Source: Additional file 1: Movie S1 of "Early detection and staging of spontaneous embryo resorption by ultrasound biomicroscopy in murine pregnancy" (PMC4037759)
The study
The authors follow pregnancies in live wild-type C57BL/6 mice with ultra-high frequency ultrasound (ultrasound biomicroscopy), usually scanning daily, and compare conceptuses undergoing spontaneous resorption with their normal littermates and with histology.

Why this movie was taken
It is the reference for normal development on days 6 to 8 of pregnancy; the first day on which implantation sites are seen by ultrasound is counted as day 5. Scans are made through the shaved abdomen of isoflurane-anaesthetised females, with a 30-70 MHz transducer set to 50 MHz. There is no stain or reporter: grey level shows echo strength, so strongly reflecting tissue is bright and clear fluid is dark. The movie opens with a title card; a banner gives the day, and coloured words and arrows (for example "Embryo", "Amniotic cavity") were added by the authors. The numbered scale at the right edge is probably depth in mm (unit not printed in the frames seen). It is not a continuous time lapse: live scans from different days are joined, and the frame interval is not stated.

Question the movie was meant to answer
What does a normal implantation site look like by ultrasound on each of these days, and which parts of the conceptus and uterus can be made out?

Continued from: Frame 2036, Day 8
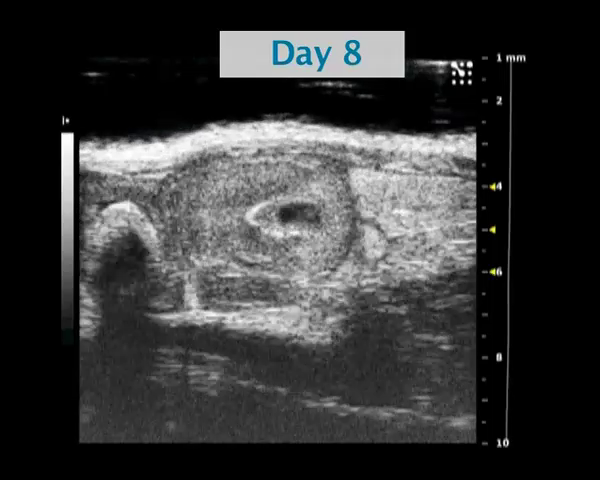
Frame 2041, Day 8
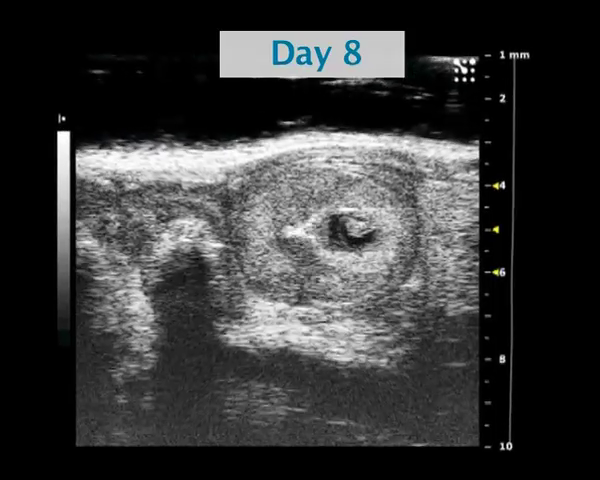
The conceptus is cut through its fluid space and the tissue inside it, so the embryo candidate is back in view. A curved, echogenic body about 0.6 by 0.5 mm lies toward the end away from the bowel, with dark fluid along its bowel-side and deep faces. The curve would suit a folding embryo edged by amnion, but an oblique cut through allantois could also look hooked, and nothing is labelled. No heartbeat can be judged from a single section.

The cavity, about 1.1 by 0.8 mm, and the swelling, about 4.4 by 3.6 mm, match the first day 8 section, so this is that plane again rather than growth.

Bright walls converge on a compact spot at the bowel-side end. This apex fits the V-shaped outline of an ectoplacental cone, although meeting trophoblast-decidua boundaries could contribute. The weakly echoing patch beneath could be maternal sinuses or partial shadow. Brighter tissue surrounding the conceptus inside a darker periphery suggests regional decidua.

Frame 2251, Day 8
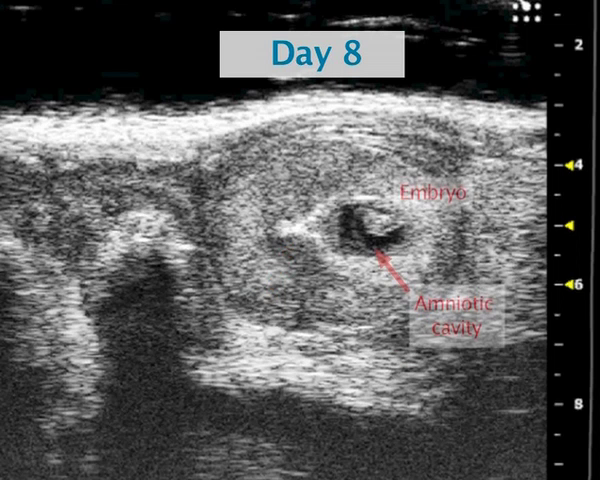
The conceptus now has its axis confirmed: ectoplacental cone (EPC) at the bowel-side apex, embryo and amniotic fluid toward the opposite end. The EPC arrow ends on the compact bright spot where the walls converge, so my alternative of trophoblast-decidua boundaries alone becomes less likely. In mice generally, the cone lies mesometrially, where trophoblast meets incoming maternal blood and later contributes to the placenta.

The "Embryo" label, still fading in without a pointer, appears beside the curved echogenic body, strongly supporting it as the embryo. The amniotic arrow reaches fluid along its deep face. The bowel-side fluid may be exocoelom, as in the other labelled section, but no amnion is resolved between them. Amniotic fluid cushions the embryo and gives it room to fold and turn.

The authors also mark the thin, dark outer rim as myometrium, confirming my day 7 reading. The section is held and enlarged; against the scale, nothing grew.

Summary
Across days 6–8, the mouse uterus and conceptus build a shared structure: decidua encloses the conceptus first, and fluid-filled cavities become visible later. At day 6, the site is a solid swelling about 2 × 1.6 mm, with short central echoes and no recognisable embryo. At day 7, the swelling is about 3.4 × 2.6 mm and contains a compact, strongly reflecting conceptus, with the ectoplacental cone (EPC) and trophoblast labelled. At day 7.5, a swelling about 4.2 × 2.5 mm holds an elongated conceptus with the first labelled cavity, a narrow proamniotic slit about 0.7 × 0.15 mm, at the end away from the cone. At day 8, the swelling is about 4.4 × 3.6 mm and encloses clear fluid up to about 1.2 × 0.8 mm. Embryo, allantois, exocoelom, amniotic cavity, cone and myometrium are labelled there.

In mice generally, decidua nourishes the conceptus and restrains trophoblast, the cone contributes to the placenta, and the allantois forms the umbilical vessels. The amnion divides the proamniotic cavity, leaving amniotic cavity and exocoelom (PMC3163621), which fits the order of labels from day 7.5 to day 8. The larger sections fit decidual growth, but identity of site and female between days is unknown. Changes within clips reflect scan plane, replay or magnification; cell division, gastrulation and blood flow were not seen directly.

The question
The movie answers this clearly for overall appearance and partly for fine anatomy. Normal sites are solid swellings at day 6, swellings with a small echogenic core at day 7, swellings with a narrow central cavity at day 7.5, and swellings with a fluid-filled conceptus containing tissue at day 8. The labelled day 6 site, the day 7 EPC/trophoblast section, the day 7.5 proamniotic section, and the day 8 allantois/exocoelom and embryo/amniotic cavity sections show this. The final day 8 section is strongest for the embryo. Identification rests on the authors' labels: the amnion is unresolved, the day 6 conceptus is not identifiable, and apparently one site is shown per stage, so normal variation remains unknown.

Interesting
1. Decidua differs regionally: grainier, more echogenic tissue surrounds the conceptus inside a darker periphery at days 7, 7.5 and 8. This could reflect decidual cell size, packing or vascularity. The pattern is moderately certain, the cause uncertain. Plane-matched histology with ploidy and endothelial markers would test it.

2. A weakly echoing patch lies beneath the day 7 core and the day 8 cone. It could be maternal blood sinuses, but shadow from the reflective tissue above is equally plausible; confidence is low. Changing beam angle would move a shadow, while Doppler or microbubbles would reveal perfused sinuses.

3. At day 7.5, the cone end of the conceptus faces a cluster of echo-poor round profiles just outside the swelling. They could be mesometrial vessels, which would mark the side where maternal blood arrives, or coils of oviduct; confidence is low. Colour Doppler would show flow in vessels, and tracing the profiles in three dimensions would show whether they join the oviduct. The two labelled day 8 sections look different but belong to one continuous sweep, so they are planes of what is almost certainly one conceptus, not two stages.

